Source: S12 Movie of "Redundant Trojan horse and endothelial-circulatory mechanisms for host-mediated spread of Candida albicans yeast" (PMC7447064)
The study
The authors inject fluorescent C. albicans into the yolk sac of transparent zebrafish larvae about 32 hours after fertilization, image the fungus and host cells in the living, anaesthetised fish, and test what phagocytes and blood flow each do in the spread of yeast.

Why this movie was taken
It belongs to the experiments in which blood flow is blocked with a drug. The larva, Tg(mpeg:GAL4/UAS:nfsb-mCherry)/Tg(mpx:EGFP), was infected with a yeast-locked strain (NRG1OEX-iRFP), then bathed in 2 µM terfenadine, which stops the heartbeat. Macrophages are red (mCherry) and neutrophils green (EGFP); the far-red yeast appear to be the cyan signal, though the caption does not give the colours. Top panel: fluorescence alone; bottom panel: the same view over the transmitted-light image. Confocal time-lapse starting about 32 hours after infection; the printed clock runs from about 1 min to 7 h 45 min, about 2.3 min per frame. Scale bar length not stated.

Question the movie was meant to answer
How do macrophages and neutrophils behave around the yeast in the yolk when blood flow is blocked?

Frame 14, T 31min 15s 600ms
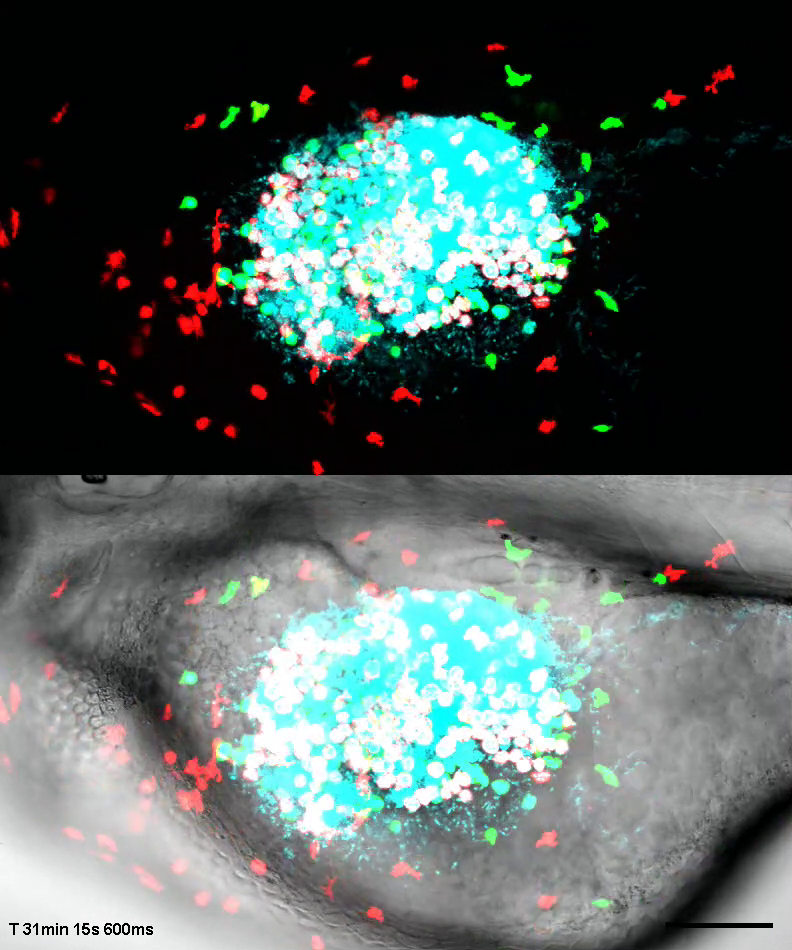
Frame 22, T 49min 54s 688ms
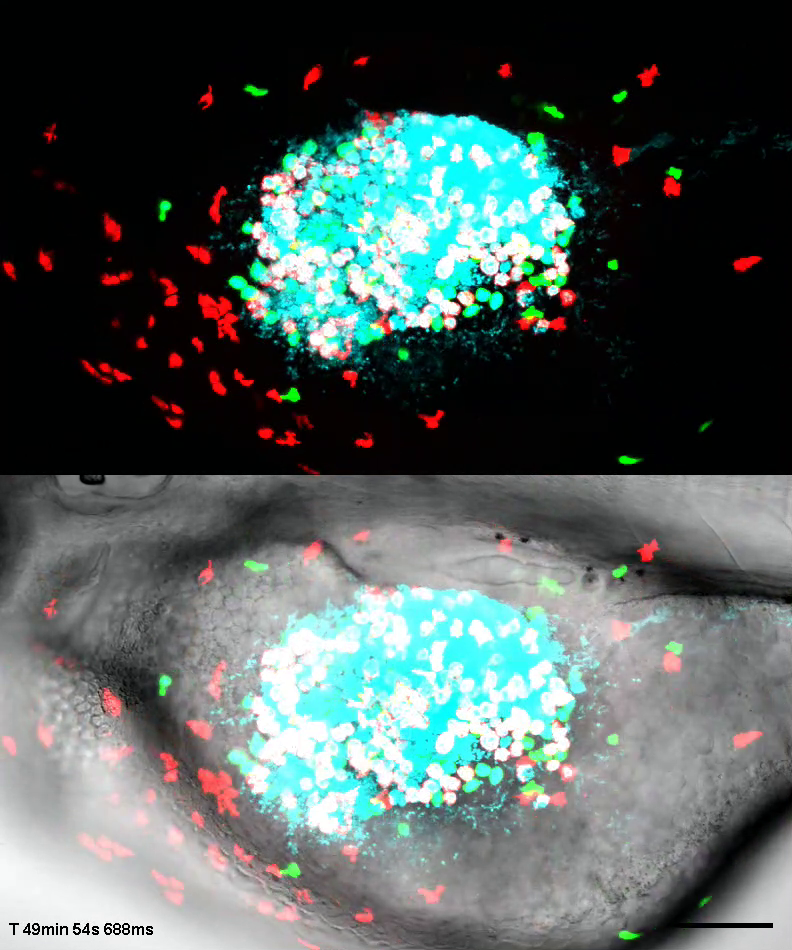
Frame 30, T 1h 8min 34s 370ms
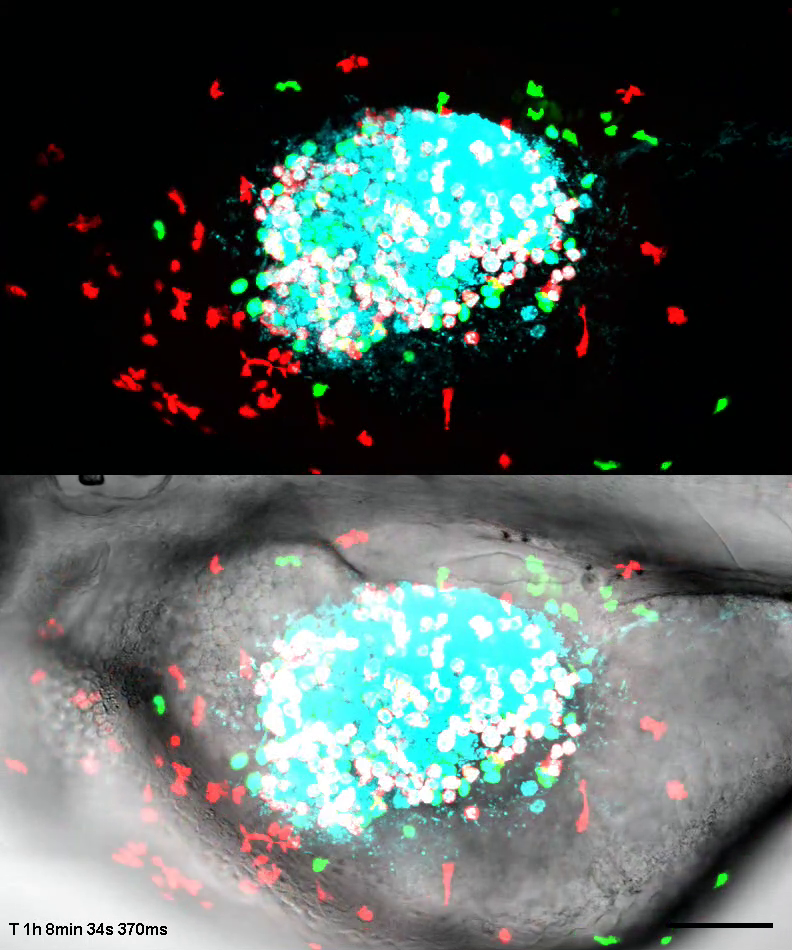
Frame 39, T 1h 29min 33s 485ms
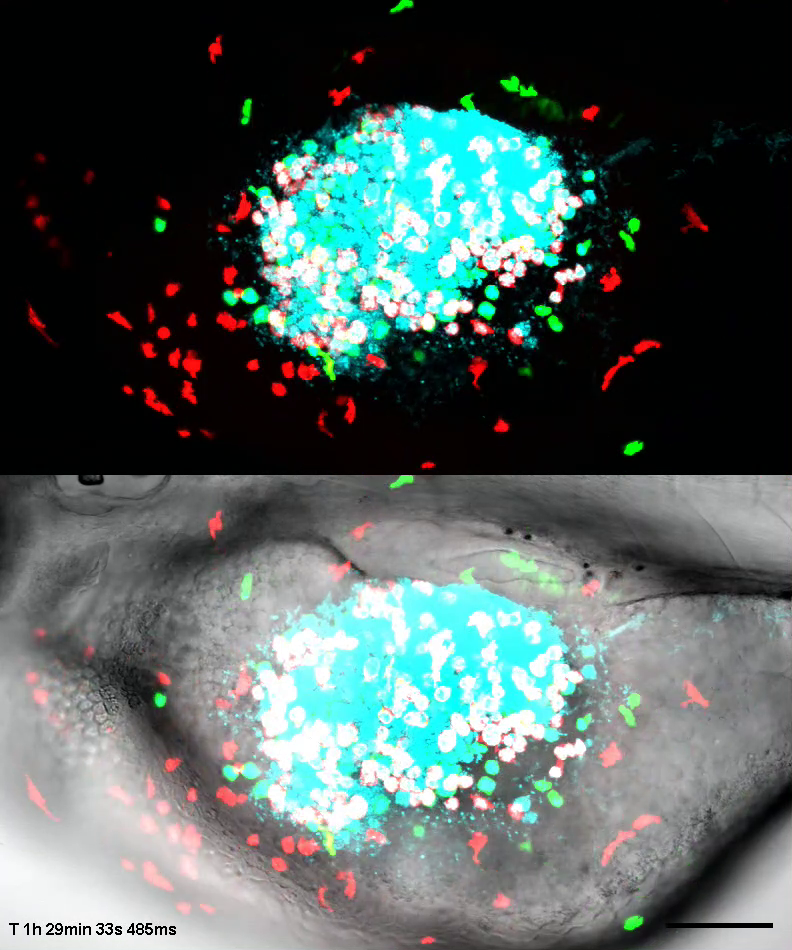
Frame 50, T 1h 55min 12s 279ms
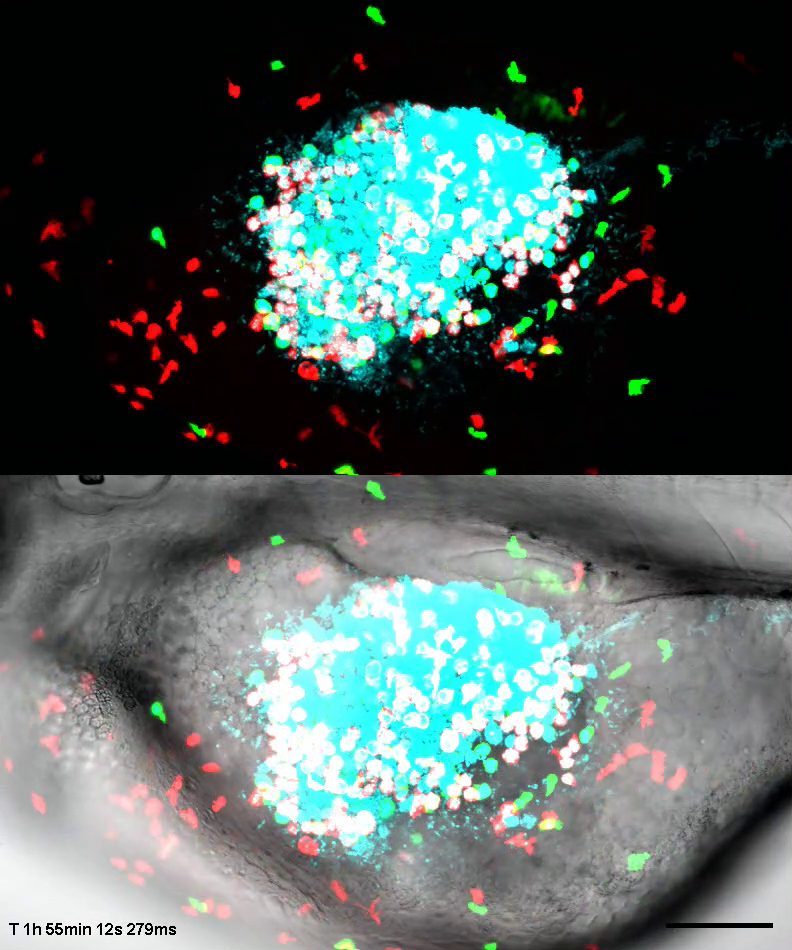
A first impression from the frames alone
A yeast-filled neutrophil and then a neighbouring loaded macrophage lose their whole-cell reporters within minutes, leave rounded yeast bodies, and draw two waves of phagocytes. Seen: EGFP drops to near background by about 36 min and mCherry in the next cell goes within about 5 min, while the yeast stay bright and clumped. Neutrophils then macrophages gather, leave, and gather again. Inference: successive host-cell lysis, possibly one death promoting the next, followed by a small local swarm. A yeast-locked strain makes hyphal piercing an unlikely cause, so a yeast-form route to phagocyte death would be notable. Expulsion, reporter loss or a depth change are alternatives.

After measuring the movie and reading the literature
Yeast-stuffed immune cells abruptly lose their label
In one zebrafish larva, three immune cells packed with a fungus locked in its yeast form lost their fluorescent contents within minutes but left the yeast as a tight ball, which looks like cell death although no death dye was used, and one of two balls followed was apparently swallowed by another immune cell.

Membrane failure, depth, drug toxicity and spread of death from cell to cell could not be tested here: there is no death dye, no z-stack and only one suitable pair.

What is seen is clear. At the tail-side ventral corner a yeast-packed neutrophil loses its green rim between frames 12 and 16 (ring excess green 53, 30, 11, 1, 0), while its yeast signal goes from about 171 to 146. One to two frames later, about 35 px away, a loaded macrophage loses mCherry (217, 88, 16, 7 in frames 14-17), yeast still bright. Both fade in place and no emptied cell leaves. Each leaves a grainy yeast ball that stays compact for about 100 minutes. A second neutrophil at the opposite edge does the same at frames 51-55. That makes three cells, in one larva.

Lytic death is the best inference. Neighbours keep their label, and two reporters in two cell types are affected. Against it, the first neutrophil's yeast signal dimmed and later rebounded, and the whole frame dimmed mildly, so some optical change is present. It does not explain a loss that is nearly total and never reverses. Nothing shows that yeast load or any yeast factor was the cause.

The two waves are weaker. Around the macrophage remnant, neighbour signal reaches the 97th-98th percentile of windows round intact loaded cells in frames 15-26 and the 97th in frames 48-56. But the neutrophil's first window is only at the 83rd, fourteen overlapping windows were tested, and the second neutrophil loss drew no burst. This is an excess at one site of two, in a busy margin, with neutrophils nearby before the macrophage lost label.

The first reader missed a possible sequel. Phagocytes pass over the balls and leave, then a loaded macrophage crosses at frames 59-62 and one of two balls is no longer seen. Red-and-cyan pixels rise from 122 to 219 but fall back to 152-170, so uptake is about even odds.

No clear case appears in four other movies, none a sensitive test.

The paper uses this movie only to show that phagocyte responses persist without flow; S10 Fig and Fig 2, both viewed, do not show these events. Filament-independent macrophage lysis is known in vitro (PMC4382923), and efferocytosis of loaded neutrophils in zebrafish (PMC6746390). What remains new is a small in vivo instance, worth a death dye and full z-stacks in flow-intact siblings.

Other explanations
Non-lytic expulsion (about 8%): known in this paper (S3, S4); predicts a labelled emptied cell beside the clump, not seen for the two events. A deposit-like case is visible elsewhere (x 245, y 220, frames 76-82), so the view can show one. 
Quenching inside an unlabelled eater (about 9%): EGFP vanishes after efferocytosis in PMC6746390; no labelled eater is present at loss and mCherry is lost too, but an unlabelled eater is not excluded. 
Depth change (about 6%): yeast dimming and rebound of the first neutrophil clump favours some; against it, host label never returns over more than 40 frames and the macrophage clump stays bright. 
Bleaching (about 2%): mild whole-frame dimming seen, but neighbours keep label. 
Neutrophil attack on the macrophage: neutrophils near at frames 13-15; compatible, not separable from independent death. 
No swarm, just busy traffic: likely; intact controls have over 60 px of neighbour in 51-57% of cell-frames. 
Terfenadine toxicity: untested.

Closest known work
Nearest opened: PMC4382923 (passages): C. albicans can trigger macrophage lysis uncoupled from filamentation. Same: phagocyte death without hyphae. Differs: murine macrophages in vitro with PI; most filament-blocked strains did not lyse. 
PMC6746390 (passages): zebrafish, same reporter types; living neutrophil-to-macrophage shuttling, and efferocytosis of whole bead-laden neutrophils with rapid EGFP loss and persisting cargo. Differs: there loss follows engulfment; here label goes about 100 min before any uptake. 
PMC6520444 (keyword passages): zebrafish Candida imaging; nothing on label loss found. 
Abstract only: PMC4509513 (recruited macrophages eat infected apoptotic macrophages, M. marinum), PMC3430864 (non-lytic expulsion), PMC6189146 (candidalysin cytolysis), PMC12256248 (swarming on hyphae). 
Left as new: only the in vivo instance, 3 cells in 1 larva, of loaded phagocytes of both types losing label and leaving lasting compact yeast remnants.

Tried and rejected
Clump finder: most bare clumps have hidden births, not counted as deaths. Loss-filter candidates at x,y 589,206; 332,355; 489,323; 285,264 rejected by eye as crossings or dense edges; 242,222 looks like a deposit; 470,370 shows a neutrophil moving off a faint clump. S1 bare clumps rejected: one fades slowly, one has no visible birth. General swarm rejected: the second neutrophil loss drew no burst. Death-to-death spread untested, one pair.

